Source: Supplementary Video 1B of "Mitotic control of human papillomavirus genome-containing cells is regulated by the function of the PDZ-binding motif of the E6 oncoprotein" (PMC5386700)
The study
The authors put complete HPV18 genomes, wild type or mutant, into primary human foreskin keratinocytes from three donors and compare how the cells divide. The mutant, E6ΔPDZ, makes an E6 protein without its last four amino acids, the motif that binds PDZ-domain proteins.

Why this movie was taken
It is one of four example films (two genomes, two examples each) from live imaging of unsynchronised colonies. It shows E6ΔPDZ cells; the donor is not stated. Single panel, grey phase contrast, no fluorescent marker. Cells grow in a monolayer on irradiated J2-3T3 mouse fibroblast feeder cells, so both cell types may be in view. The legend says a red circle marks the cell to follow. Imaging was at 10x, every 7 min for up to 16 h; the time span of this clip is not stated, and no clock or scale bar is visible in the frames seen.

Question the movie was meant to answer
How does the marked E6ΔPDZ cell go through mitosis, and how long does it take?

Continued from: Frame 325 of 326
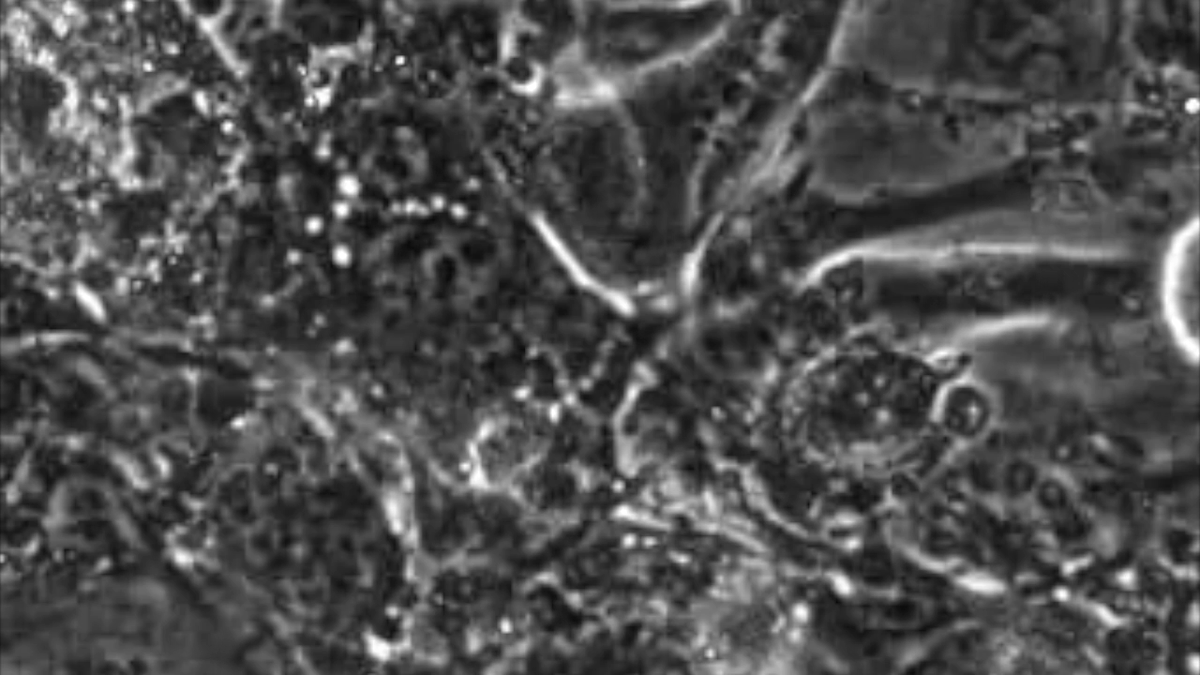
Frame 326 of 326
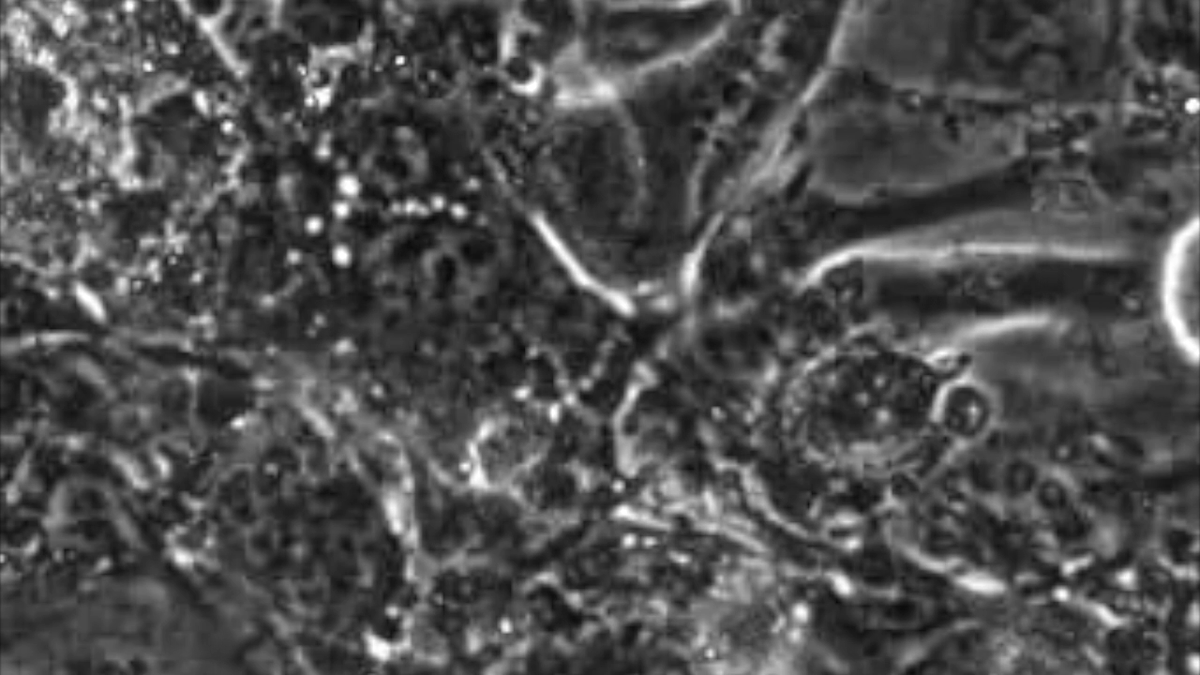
The cells show no change here: every border, granule and rounded body matches the previous frame, so this is almost certainly the same acquisition repeated, and it says nothing about whether the cells have paused. The rounded cell at the right edge is still undivided, and the small sphere beside the speckled oval still has its crisp rim and dark core, so neither outcome is settled.

The film therefore ends with one probable binucleate cell that rounded and furrowed into three lobes, whose lasting number stayed unclear, and a neighbour that made a single plate and cleaved in two. Both divided within the same sheet of E6ΔPDZ cells, so losing the PDZ-binding motif does not by itself prevent bipolar division. Whether it makes abnormal division or delay more or less common cannot be judged from two cells without the wild-type films.

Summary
HPV18 keratinocytes divide within a sheet supported by non-dividing fibroblasts. In other work, E7 drives cells into the cycle while E6 removes p53; this mutant E6 lacks its PDZ-binding motif. To divide, a cell loosens adhesions, rounds under cortical tension, separates chromosomes, cleaves and respreads.

Each image is held for five frames, so times assume 7 min per change and no skipped acquisitions. A probable binucleate cell stayed in interphase until about frame 90, and both nuclei lost their outlines together as it rounded by frame 105. A three-armed dark band then divided its interior into three pale zones, and about 49 min after full rounding it began furrowing into three matching lobes (frames 140–145), which flattened by frame 155; one border between them was lost. A neighbour then rounded, formed a probable metaphase plate by frame 185 and cleaved in two by frame 200, about 42 min from dome to separated chromosomes. Elsewhere, granular bodies blebbed, gathered and dispersed, some probably dying.

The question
The movie answers this largely. The legend lists this clip as an abnormal E6ΔPDZ division, which fits the binucleate cell that cleaved into three lobes. It took about 63 min from the first tightening of its margin (frame 95), or 49 min from full rounding, to the first furrow (frame 140), and about 84 min to flattened daughters (frame 155). In the companion wild-type clip of a normal division, first narrowing to first notch took about 28 min if its images are also 7 min apart. The branched band and matching lobes make a tripolar division probable, but chromosomes were not labelled and the lasting number of daughters is unknown. The circle (frames 63–223) also encloses the neighbour's bipolar division (frames 165–200). The companion clips include a normal E6ΔPDZ division and an abnormal wild-type one, so chosen examples attribute nothing to the mutation.

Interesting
First, the marked cell's two nuclei entered mitosis together and it furrowed into three lobes. Earlier cytokinesis failure may have left extra centrosomes and a tripolar spindle, as filmed in binucleate bronchial cells (PMC5355243). I am moderately confident of both. The neighbour, which may also have held several nuclei, divided in two, perhaps by clustering its poles; there my confidence is low. Imaging labelled histone, tubulin and centrin, in wild-type and mutant colonies, would test this.

Second, the border between the marked cell's right and lower lobes disappeared after cleavage. A regressed furrow could create another multinucleate cell, and incomplete multipolar mitoses do produce binucleate cells elsewhere (PMC5355243), but overlap or flattening could hide the border. My confidence is low. A membrane marker with anillin or septin labelling, followed for a full cycle, would decide.

Third, the neighbour began rounding as the first division's lobes flattened. In other epithelia, stretch promotes division through Piezo1 (PMC12571905), but one pair may be coincidence. My confidence is low. Many neighbouring divisions could be compared with randomised timings, then repeated with Piezo1 inhibited or cells stretched.

